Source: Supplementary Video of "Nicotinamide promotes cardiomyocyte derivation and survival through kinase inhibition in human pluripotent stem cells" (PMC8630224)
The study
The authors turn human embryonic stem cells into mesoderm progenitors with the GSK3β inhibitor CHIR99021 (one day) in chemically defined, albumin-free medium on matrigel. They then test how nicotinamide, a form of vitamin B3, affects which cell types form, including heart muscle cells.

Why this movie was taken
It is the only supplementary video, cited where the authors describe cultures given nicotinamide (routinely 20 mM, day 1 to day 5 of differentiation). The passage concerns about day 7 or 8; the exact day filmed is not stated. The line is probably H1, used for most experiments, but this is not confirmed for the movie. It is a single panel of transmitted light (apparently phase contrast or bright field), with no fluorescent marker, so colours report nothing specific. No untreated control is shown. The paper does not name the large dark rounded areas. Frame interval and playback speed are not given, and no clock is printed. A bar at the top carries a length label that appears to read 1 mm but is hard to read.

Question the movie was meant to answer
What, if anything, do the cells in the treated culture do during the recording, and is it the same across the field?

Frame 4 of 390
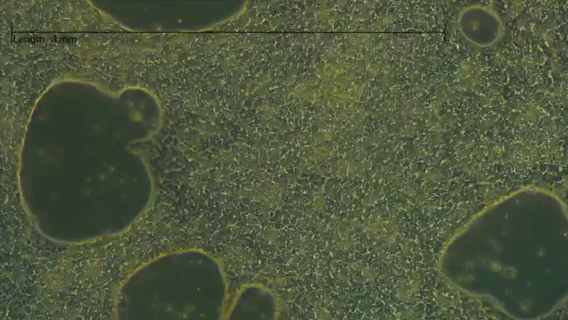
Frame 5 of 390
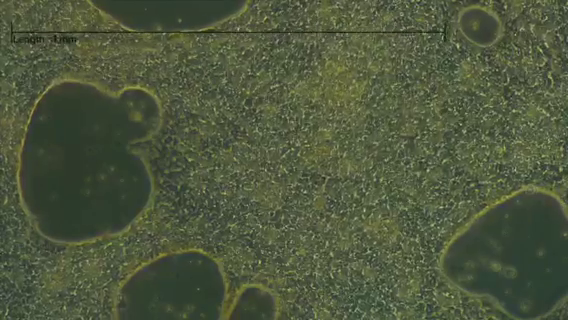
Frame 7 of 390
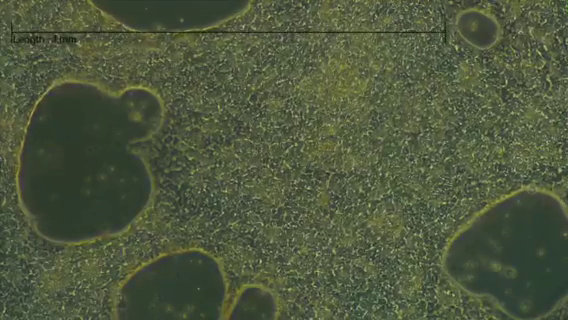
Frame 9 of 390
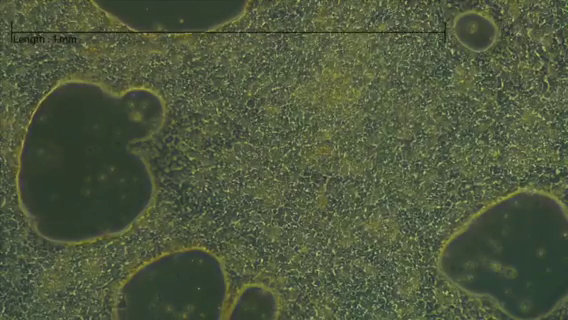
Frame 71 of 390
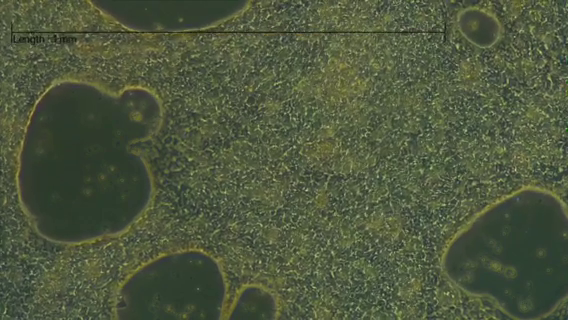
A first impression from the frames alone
One zone is stretched before its neighbour's compaction peaks. Tracking indicates that a broad band compacts by about 10% in area at the height of the beat, while the lower mid-sheet first lengthens by about 8% and compacts little. The sheet looks continuous, so its texture does not predict this division. Early, strong contractile cells probably stretch later-firing, weaker or non-muscle cells. The stretched cells would then receive cyclic strain on every beat, which could influence their maturation or fate; that last step is a guess.

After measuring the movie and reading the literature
Contraction wave stretches heart cells before they shorten
In the one filmed sheet of lab-grown human heart muscle cells, each beat crosses the field as a wave, so cells ahead of it are pulled longer by about a tenth and then shorten almost as much as their neighbours, which argues against a separate non-muscle zone.

What cannot be tested comes first: there is one field, no control, no clock and no marker, so force, calcium, cell identity and absolute speed are unknown.

The first reader saw a band that compacts by about 10% and a lower mid-sheet that is stretched first and compacts little. The numbers hold; the division into two kinds of tissue mostly does not.

File order is partly scrambled, so I sorted frames by beat phase and chained optical flow round the beat. The loop closes to 0.14 px against movements of 5-10 px; the two halves of the movie agree (r=0.994) and an artificial contraction is recovered. Band sites compact by 9.4% on average (21 sites); lower-zone sites expand by 10.0% and dip only 1.4% below the quiet phase (19 sites). Eight of eight single frames near peak show both.

Shortening starts at the right edge and sweeps left and down, reaching the lower mid-sheet a third of a beat after the band. Of 234 sites, 209 move at least 5%; 205 of these shorten faster than they lengthen, as active heart muscle does, and 201 fit a delayed copy of the band's trace better than an inverted one. In the lower zone the counts are 19 and 18 of 19. From their own longest state lower sites shorten 10.3%, band sites 11.5%. A simple model of an all-active sheet gives about the measured delay and excursion; a passive or weak patch does not. So the lower zone most likely contracts actively, later and perhaps slightly less. 'Compacts little' largely reflects where zero is set in a sheet that is never wholly at rest.

Against this: 25 of 234 sites barely move, near holes and edges; 8 of 209 fail one or both shape tests; the model does not reproduce the full +12/-2% asymmetry; an instant two-region fit still explains 80% of the lower trace; the front is curved, so straight-line fits are moderate.

Thus 'early cells stretch later-firing cells' is supported by timing; 'non-muscle' is unlikely for this zone, 'mildly weaker' stays open, and effects on maturation or fate are untested.

The paper uses the movie only to show beating on day 8. Its conduction data come from replated day-25 cells, and there text and figure disagree. The nearest work, PMC7511828, already describes contraction waves and suggests passive stretching in such sheets; PMC9299844 models stretching by neighbours. What is left as new is the measured strain map of this one sheet.

The wave covers about 1.3 mm per beat if the bar is 1 mm. The frame interval and wide-field calcium imaging would separate slow conduction, fast beating and re-entry outside the field.

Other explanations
1. Lower zone passive or non-muscle (about 7%). For: almost no compaction below the quiet phase; an instant two-region fit explains 80% of its trace; upside-down band traces also correlate fairly well in the lower zone (median 0.88 vs 0.96 delayed). Against: 19 of 19 lower sites shorten faster than they lengthen; the zone returns to zero while the band is still 7.6% compacted; a Kelvin-Voigt element explains at most 52%; the passive model gives the wrong delay and too little motion.
2. Late-firing and also somewhat weaker cells (about 25%, compatible with the wave). For: mean own shortening 10.3% vs 11.5%; weak sites beside the left hole and at the bottom edge, including three at y295, x255-295 just below the lower zone. Against: a zone at 40% strength gives only 0.27-0.33 of the band's motion in the model; measured about 1.0. A mild deficit cannot be excluded, because tethering also changes strain.
3. Artefact of tracking, bar, compression or scrambled frames (about 3%): bar strain is confined to about y<60; closure, split-half, synthetic and single-frame tests pass.
4. Wave circling the left hole (under 5%): phase winding is 0 there and round the open sheet. A rotor outside the field is untested.

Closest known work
Nearest: PMC7511828 (opened, passages): hiPSC-cardiomyocyte sheets, phase-contrast motion vectors with field potentials. Same: contraction waves crossing a sheet, and a suggestion that the central region may be passively stretched. Differs: no local area strain in the passages read; excitation was measured.
PMC9299844 (opened, passages): monolayers on rigid plastic have differing neighbouring contraction profiles, and a model has stronger cells stretching adjacent weaker ones. Same: stretch by neighbours on every beat. Differs: near-synchronous firing (start spread 38 ms or less), with unequal strength and adhesion rather than delay as the cause.
PMC7210299 (opened, passages): conduction in differentiating hiPSC-cardiomyocytes; no strain in the passages read.
PMC10716988 (abstract only): activation delay causes early shortening and rebound stretch in ventricles.
PMC13586264 (abstract only): label-free wavefront sensing.
Left as new: only the measured size and map of stretch-before-shortening in one day-8 nicotinamide-treated sheet.

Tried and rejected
Reading in file order (scrambled). Strain near the length bar (false). Passive recoil of the lower zone (Kelvin-Voigt fit poor; one-dimensional model wrong in delay and size). Circulation round the large left hole (zero winding). Absolute speed (no frame interval). Looped clip: no identical consecutive frames and best matches spread over many lags. Dropped from my first draft: that all left-edge sites move 10-15% (they range from 6 to 15%) and that the lower zone shortens exactly as much as the band.

